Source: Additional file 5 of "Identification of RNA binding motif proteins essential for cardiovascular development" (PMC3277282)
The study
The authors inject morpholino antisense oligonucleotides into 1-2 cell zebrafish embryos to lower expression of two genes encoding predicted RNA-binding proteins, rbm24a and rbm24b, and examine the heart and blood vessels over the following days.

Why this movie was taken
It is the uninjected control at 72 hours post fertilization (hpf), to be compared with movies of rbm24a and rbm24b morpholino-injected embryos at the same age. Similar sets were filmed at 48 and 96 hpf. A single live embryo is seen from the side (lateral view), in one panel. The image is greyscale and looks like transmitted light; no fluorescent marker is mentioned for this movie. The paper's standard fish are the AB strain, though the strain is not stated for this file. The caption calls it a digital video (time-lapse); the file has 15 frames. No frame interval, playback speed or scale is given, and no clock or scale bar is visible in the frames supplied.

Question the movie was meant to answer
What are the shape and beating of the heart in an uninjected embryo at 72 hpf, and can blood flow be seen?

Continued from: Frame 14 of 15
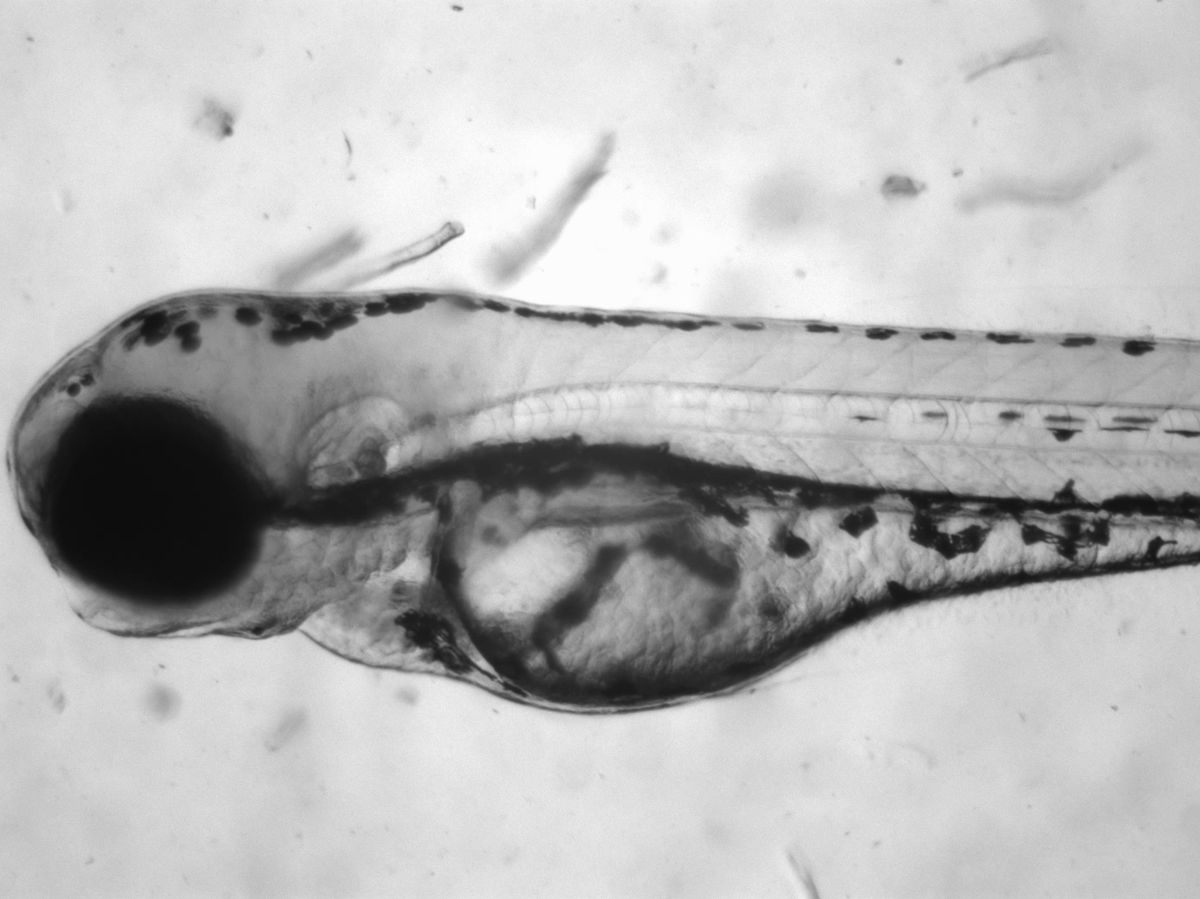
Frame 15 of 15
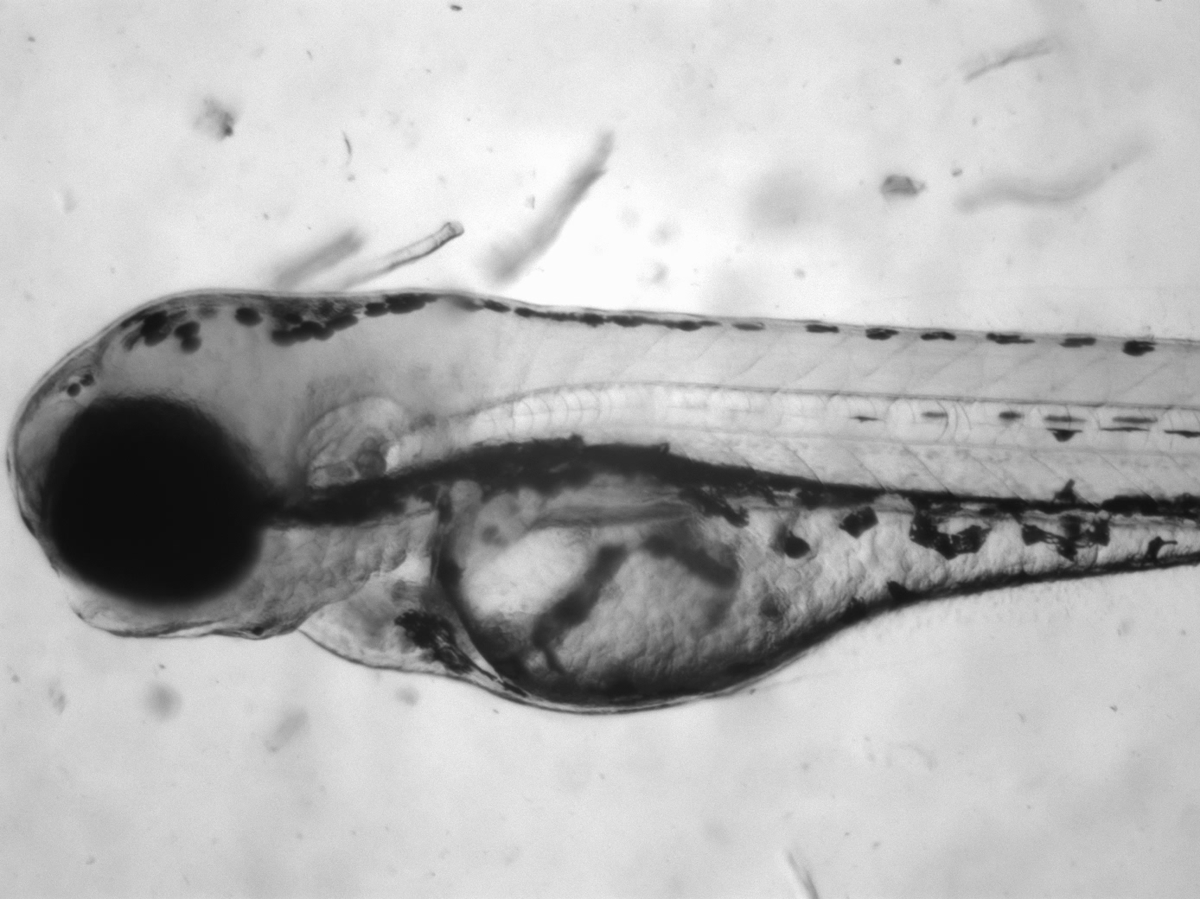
The heart moves on to the phase first seen around frames 3 and 4: a dark, blurred patch gathers again immediately in front of the pericardial melanophores. It is the darkest this area becomes in the movie. Tissue above the patch and toward the jaw pales at the same time. Blood rushing into a relaxing ventricle probably makes the patch, since fast cells smear and the aorta is quiet, its cells still short; a wall moving through focus remains possible. Its return in the same place, after a full set of other shapes, argues against a lasting change and for a repeating beat.

Taken together, the frames give a working baseline for the morphants: a heart that fills and empties in a close-fitting pericardium, an aorta whose flow pulses with it, a steady cardinal vein, and blood moving in the small vessels of the trunk, head and yolk. Heart rate, speed of flow and its direction cannot be measured without the frame interval, and the atrium is never clearly separated from the ventricle.

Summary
The zebrafish heart at 72 hpf is a two-chambered pump: the atrium receives venous blood and passes it to the ventricle, which ejects it toward the aortic arches and dorsal aorta. In this uninjected embryo that pump is working and blood is circulating. The heart passes through an ordered set of shapes in a close-fitting pericardium: smooth tissue toward the jaw at frames 1 and 2, a dark blurred patch in front of the pericardial melanophores at frame 4, a rounded chamber mottled with separate blood cells at about frames 5 to 10, smoother tissue at frame 12, then the first shapes again at frames 13 and 14 and the dark patch at frame 15. The dorsal aorta follows the same course. Its cells are short and crisp at first, drawn into streaks at frames 8 to 12 with a peak at frame 11, and short again from frame 13, while cells in the cardinal vein keep their length. Filling at frames 4 and 15, a full ventricle at frames 5 to 8 and ejection at frames 8 to 12 is the likeliest reading. The set repeats after about 11 to 12 frames, but the frame interval is unknown and single cells cannot be matched between frames. Neighbouring frames may therefore come from different beats, and even the order of phases could be reversed by sampling.

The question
Blood flow can be seen. Blood cells are rearranged in every frame in the dorsal aorta, posterior cardinal vein, vessels between the myotomes, vessels of the head and the thin vessels over the yolk. Its direction and speed cannot be measured. Beating is shown by the return of the heart to earlier shapes and by the matching aortic pulse, but its rate and regularity cannot be read. Heart shape is only partly visible: the heart is compact and without oedema, but overlap and melanophores hide the boundary between atrium and ventricle, so looping cannot be judged. In the rbm24a and rbm24b morphant movies at the same age, the heart region moves but no comparable stream of cells appears in the trunk, in agreement with their captions. Single embryos cannot show how often this occurs.

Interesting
The artery pulses while the vein beside it does not: streaks in the aorta become more than twice the length seen at frame 2, and cells in the vein change little. Resistance and compliance of the small vessels probably damp the pulse. Confidence is high for the contrast and moderate for the cause; high-speed imaging of a gata1 red-cell reporter would give velocity in both vessels.

The pericardial outline barely changes while the heart moves inside it. The atrium may fill as the ventricle empties, keeping total heart volume nearly constant. Confidence is low, since one plane cannot give volume; fast light-sheet imaging of a myocardial reporter would measure both chambers.

The broad dark bands over the yolk contain no detectable moving cells, whereas a thin loop beside them does. The bands are probably out-of-focus melanophores and the loop part of the subintestinal vessels, whose vein drains into the liver by this age (PMC4689221). Confidence is moderate to high; a kdrl vessel reporter with pigment suppressed would settle it.

